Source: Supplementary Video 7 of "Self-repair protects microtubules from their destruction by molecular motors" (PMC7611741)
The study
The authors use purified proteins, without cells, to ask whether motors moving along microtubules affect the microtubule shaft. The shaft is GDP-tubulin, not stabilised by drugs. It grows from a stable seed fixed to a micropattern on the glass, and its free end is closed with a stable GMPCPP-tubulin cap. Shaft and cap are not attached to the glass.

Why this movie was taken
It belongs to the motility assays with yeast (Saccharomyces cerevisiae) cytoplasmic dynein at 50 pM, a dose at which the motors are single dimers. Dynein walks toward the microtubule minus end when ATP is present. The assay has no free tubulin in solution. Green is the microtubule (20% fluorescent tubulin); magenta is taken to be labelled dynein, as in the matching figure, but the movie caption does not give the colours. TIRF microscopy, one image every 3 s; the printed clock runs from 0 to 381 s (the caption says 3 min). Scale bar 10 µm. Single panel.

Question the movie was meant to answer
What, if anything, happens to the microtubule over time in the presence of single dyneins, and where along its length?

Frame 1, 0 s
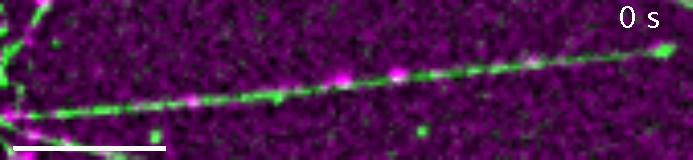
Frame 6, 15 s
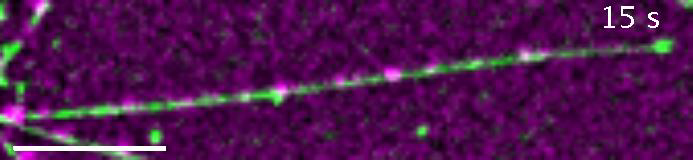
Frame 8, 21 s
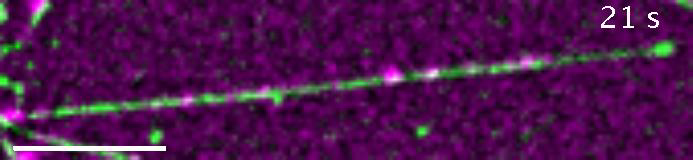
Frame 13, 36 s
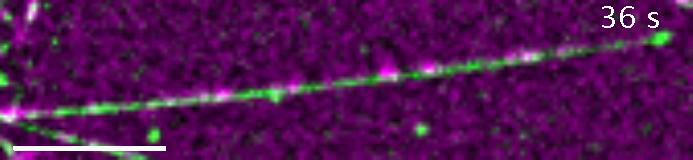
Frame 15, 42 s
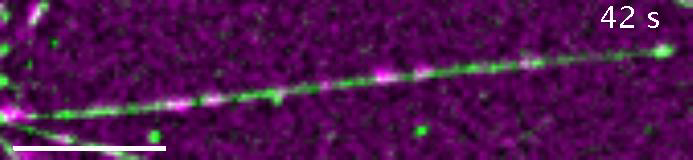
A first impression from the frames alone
The fixed dynein sits where tubulin signal steps down and where the shaft bends most. The brighter shaft ends just capward of this motor in many frames (15, 24, 117, 141, 186 s), and the outer stretch stays at about half signal. In 15, 66, 78, 117 and 153 s the slope of the shaft changes close to the same place. The cap swings about 1.5 µm while the motor site appears to move sideways only a few tenths of a micrometre, less than I would expect for a smoothly bending free beam. Three features at one spot suggest either a lattice discontinuity (change of protofilament number, an annealed joint or a growth restart) that traps dynein, or a local attachment to glass that holds the inner shaft in the evanescent field while the outer shaft lifts out. Background says the shaft is unattached, so either is unexplained. After the break, the brightest dynein on the cap-side piece is at the same distance from the cap and moves with it. That favours a lattice-bound site, or an attachment that let go.

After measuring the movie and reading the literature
Stalled dynein and dim outer shaft, not coincident
On the one microtubule tested, a dynein stuck on the shaft sits near, but 1.4 micrometres away from, a real step in tubulin brightness, and the shaft there moves and bends like its neighbours, so the three features do not mark one special site.

A dynein stays put about 9 µm from the cap. The first reader proposed that it sits where tubulin signal halves and where the shaft bends most, hence at a lattice fault or glass attachment. I tested each part on this one microtubule; no other movie shows both measurable shaft and identified motors.

The tests of coincidence come out against the finding. Step and motor lie within 0.5 µm in 1 of 112 frames; in 106 the step is 12-32 px capward, median 1.4 µm. The largest bend is at the motor in 16 of 112 frames against 18.7 expected from a uniform spread. Eleven persistent dynein sites show no preference for intensity steps (p = 0.36, low power).

The parts themselves are partly real. The motor is fixed in 108 of 112 frames, one of 12 persistent peaks. Movie 6 has two clear sites, and the paper's kymographs show near-vertical tracks. After the break it stays 133-146 px from the cap while the piece slides about 4.4 µm, so it was then bound to the lattice.

The step is a drop to 0.63, sharp and stable. It persists in 3 of 3 frames after the piece comes loose and does not follow cap displacement, so labelling or lattice is more likely than height. The cause is untested. The outer piece disassembles, so it is not the cap.

A constant bend of about 1.5-1.8° exists at x 545-560, near the step rather than the motor. That is the measurement most favourable to a joint, and it is unexplained. A green speck on the glass made the bend look closer to the motor. There is no extra flexing at the motor, and an injected 2° hinge would have been seen.

Sideways motion rises smoothly from about x 400-440. A clamped beam predicts 113 nm at the motor and 110 nm is measured; a hinge fits slightly worse and sits elsewhere. So no local pin is needed. Against this model, the fitted stiffness is too high and motion near the cap is underpredicted. What holds the inner shaft is inferred: methyl cellulose in the buffer or stray contacts.

Conclusion: motor, step and sideways range confirmed; coincidence not confirmed; trap and pin unsupported. The source figures show this sequence without remark. The nearest opened study finds kinesins do not preferentially pause at joints (PMC5347089). Low interest.

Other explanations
Missing tests first: no interference-reflection height, no cryo-EM of the lattice, no second microtubule with both channels. None can be run on these files.

Outer shaft lifts out of the evanescent field, as cause of the step (about 10 %). For: green and magenta both low there; shafts in Movie 4 dim toward an end. Against: sharp step, r = 0.10 with cap displacement (0.22 with its size), persists after release. Run brightness was too scattered to decide.

Growth restart or annealed joint at the step (546) with a small permanent bend (545-560) (about 15 % for the joint; about 5 % that it also traps this motor). For: the bend and step lie close. Against a trap: 1.4 µm offset in 106 of 112 frames; sites do not prefer steps (p = 0.36, weak power with 11).

Local glass pin at the motor (about 5 %). For: a glass-bound green speck 6-8 px beside the shaft. Against: no variance minimum at 523; the site slides with the piece after the break. A weak contact that let go is not excluded.

Soft hinge at the motor (about 3 %). Against: bend sd at 525 is 1.77° (1.57-2.00), like 1.67-1.80° at 550-600; an injected 2° hinge raises it to 2.49°. Hinges under about 1° are not excluded.

One protofilament more or fewer as the step: would alter signal by about 7 %, not 37 % (arithmetic).

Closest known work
Nearest opened: PMC5347089. Same question, motor behaviour at a label-marked lattice joint; single kinesin-1 detaches more but pauses at the joint in 1 of 61 motors, no preference. Differs: kinesin-1, engineered joints, stabilised microtubules. Left as new here: nothing established, only an uncommented label step and a stalled dynein that do not coincide.
PMC7611741 (source, opened): same sequence; stationary dyneins visible and heterogeneous label acknowledged; does not link them.
PMC3438448 (opened, passages): same yeast GST-dynein; stationary spots without nucleotide and pauses with Lis1; no lattice feature.
PMC8713758 (abstract only): protofilament-number changes as lattice defects affecting growth; no motors.
PMC3989245 (abstract only): persistence length from polymer bending.

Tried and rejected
First column-by-column trace: biased by glass specks at x 277 and 523; replaced by a rotated, drift-corrected trace with the post-loss image subtracted. One scripted fit returned nothing. Run-brightness test of evanescent height: inconclusive. Unmasked, the largest bend was at 530 or 545 in 37 of 112 frames, which favoured the first reader; with the speck masked it moved to 545-560 (38 of 112) and away from the motor. Permutation of sites against steps: p = 0.36, low power. The fragment profile in a check skips 360 s; a check includes it, but its frame 111 row misplaced the cap and is ignored.

